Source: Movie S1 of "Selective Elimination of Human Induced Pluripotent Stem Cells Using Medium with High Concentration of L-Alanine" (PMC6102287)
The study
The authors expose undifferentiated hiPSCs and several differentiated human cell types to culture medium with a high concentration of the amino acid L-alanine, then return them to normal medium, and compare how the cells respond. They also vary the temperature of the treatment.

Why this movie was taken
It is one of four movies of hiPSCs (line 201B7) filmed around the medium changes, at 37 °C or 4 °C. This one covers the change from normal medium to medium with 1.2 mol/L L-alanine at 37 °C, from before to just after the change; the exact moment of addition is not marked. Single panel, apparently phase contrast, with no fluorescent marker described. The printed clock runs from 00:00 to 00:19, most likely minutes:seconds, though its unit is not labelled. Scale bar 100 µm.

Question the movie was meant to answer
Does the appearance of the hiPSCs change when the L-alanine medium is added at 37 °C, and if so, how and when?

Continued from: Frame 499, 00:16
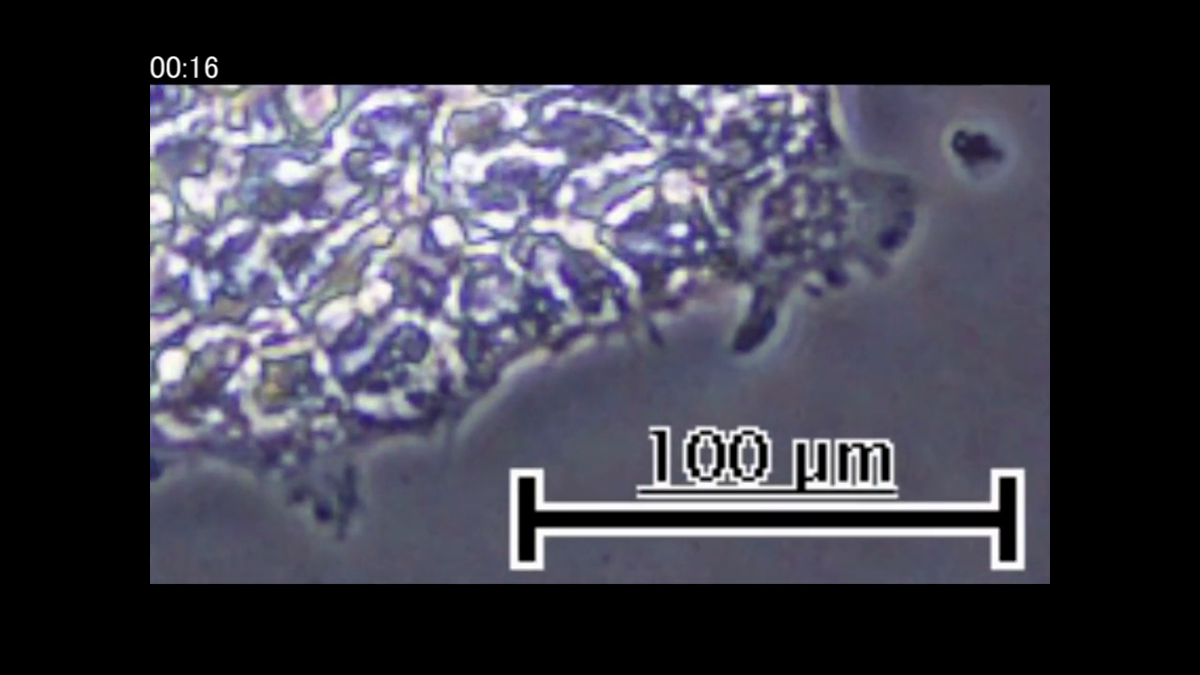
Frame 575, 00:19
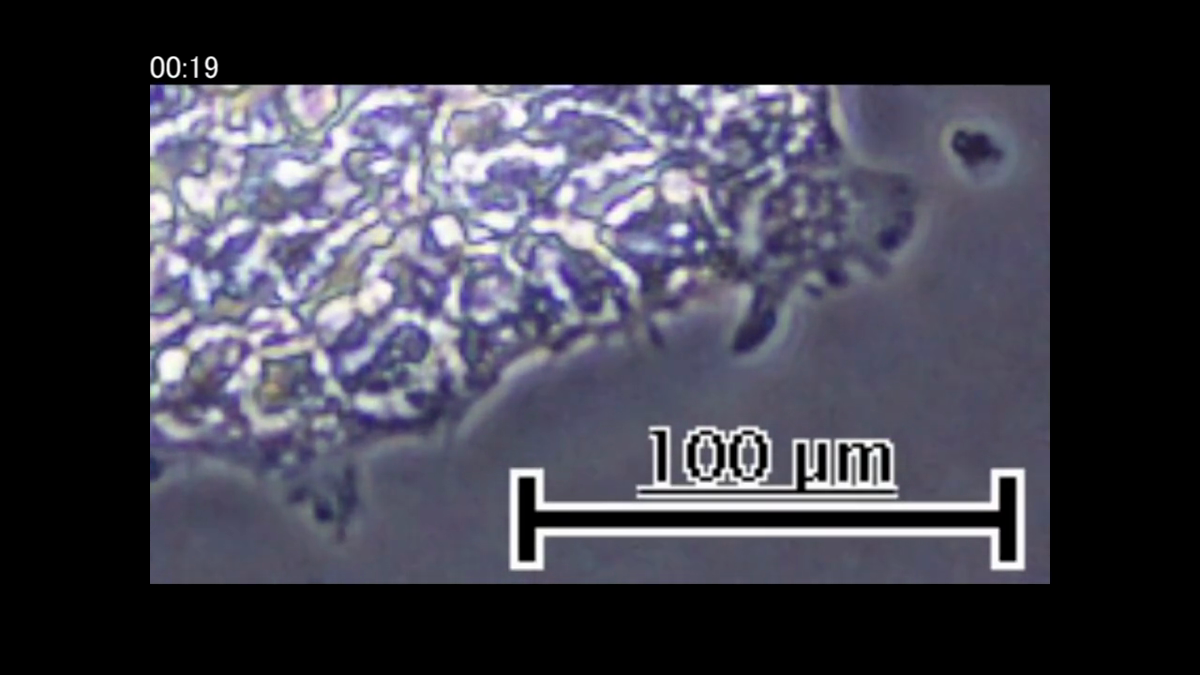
The colony's cells stay shrunken and attached, with no visible refilling, and the slow change deep in the colony now tapers off. Interior cells pale a little more and the bright strips between them still gain some ground, but by clearly smaller amounts than over the previous interval. The domed cells and other border cells no longer change. The border lamella stays beaded, with only slight dulling that does not smooth it. This looks like the last cells approaching the osmotic balance that those at the margin reached earlier.

Holding this state probably requires membranes that still let water through far faster than L-alanine. Cells torn open should lose their contents and collapse to flat, low-contrast remnants, whereas these keep strong halos and crisp contours, although paling alone does not settle their viability. The tip of the lamella and the protrusion hold, so matrix contacts probably survive.

The response of the adherent cells thus began between clock 00:04 and 00:05, during the last of the fluid disturbance. It was largely complete at the margin by about 00:11 and slowed in the interior only after about 00:16. If the clock reads minutes:seconds, that speed fits osmotic water loss, but it is too short to show whether alanine uptake restores volume or whether the cells survive.

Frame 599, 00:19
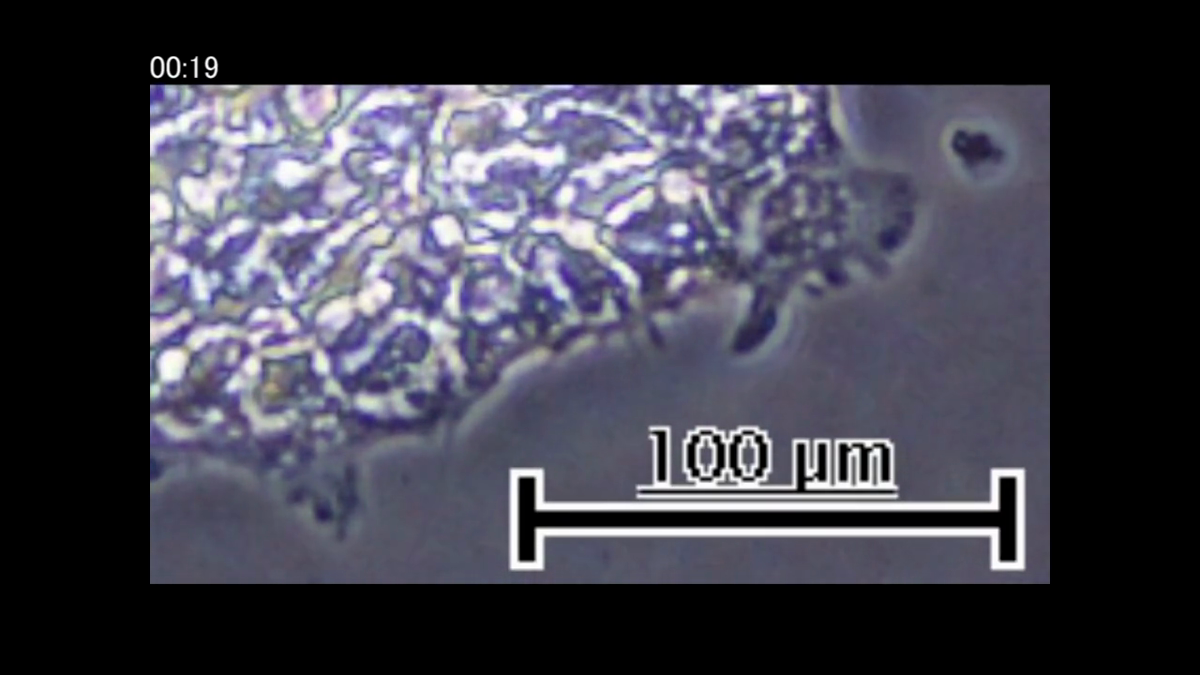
The colony's cells do not visibly change during this last fraction of a clock count, so margin and interior are probably now both close to their new osmotic balance, with water neither leaving nor returning in amounts we can see. The compact, mottled interior cells keep their outlines and the bright strips between them hardly spread. The border lamella stays beaded behind its smooth tip, and its edge and the nearby protrusion hold their places, so matrix contacts still appear intact.

Shrinkage itself remains an inference from the reshaped cell bodies, the beading and the spreading bright strips, because the anchored colony margin has not drawn in. L-alanine may be entering through transporters, but too little time has passed to show any refilling.

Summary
These hiPSCs form a tightly joined colony anchored to its substrate, and each cell's volume follows the balance of water and solutes across its membrane. From 00:00 to about 00:03 the colony rests, with smooth border lamellae and large, dark-bodied cells. Between 00:03 and 00:05 repeated fades affect cells and bare substrate alike, probably because the liquid surface moves during the medium change. By 00:04 a small body outside the colony has turned dark and irregular. Between 00:04 and 00:05 the border lamella starts to grow grainy and interior cells begin to change with it. Beading and reshaping are about half complete by 00:06 to 00:07. The margin is nearly steady by 00:11, with mottled, reshaped cell bodies and nucleus-like bodies blending into the cytoplasm. Interior cells go on paling, and bright strips between them spread, until about 00:18. Osmotic water loss into concentrated L-alanine best explains this, though volume was not measured. The margin stays anchored, probably through integrins. No cell visibly refills, and alanine uptake cannot be judged from this clip.

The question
Largely answered. The cells' appearance clearly changes around the medium change at 37 °C, and the change persists to 00:19. Against the resting colony, cells become mottled and reshaped, with brighter strips and bodies between them and a beaded border lamella. The fades themselves are optical, and they also occur in the companion movies when medium is exchanged. In Movie S3, at 4 °C, the same L-alanine medium brings similar beading and paling, so the initial response does not need 37 °C, as expected for passive water loss. In Movies S2 and S4 normal medium drives the appearance the other way, which argues against the act of exchange as the cause. At 37 °C those cells become large, smooth domes; at 4 °C they change less. This fits solute having entered the cells at 37 °C before the return, but no movie measures alanine. The addition is not marked, so delay after exposure is unknown. The clock may not be real time, because the fades switch within single video frames and the whole exchange takes under two counts. In HeLa cells most volume change falls within the first minute after exchange (PMC8649806). Without matched sucrose, alanine-specific effects cannot be separated from osmotic ones, and survival is not tested.

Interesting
The border lamella beads near its cell body while its tip stays smooth. Border cells also bead at 4 °C in Movie S3, and similar beads fade when normal medium returns in Movie S4, so they are reversible and need no warm metabolism. They may be membrane drawn over organelles, folds or vacuoles, and the tip may be too thin or actin-rich to form them. Confidence is high for the pattern, low for the cause. Membrane, mitochondrial and actin dyes, with sucrose at matched osmolality, would test this.

The small body outside the colony changes before the lamella beads. A round, bright body at the colony edge in Movie S3 likewise becomes angular after L-alanine, and one in Movie S4 rounds up again in normal medium. Osmotic collapse of a loose cell is therefore more likely than rolling or defocus, and would place L-alanine's arrival within the fades, by 00:04. Confidence is moderate; a tracer dye in the added medium with a viability dye would help.

Interior and margin start to change together, but the interior finishes later. Simultaneous onset makes delayed first arrival unlikely. Slower exchange through narrow clefts, lower water permeability, or medium still mixing between packed cells could prolong the change. Confidence is high for the difference, low for its cause. Confocal volume imaging with an extracellular tracer, in intact colonies and isolated cells, would separate these.

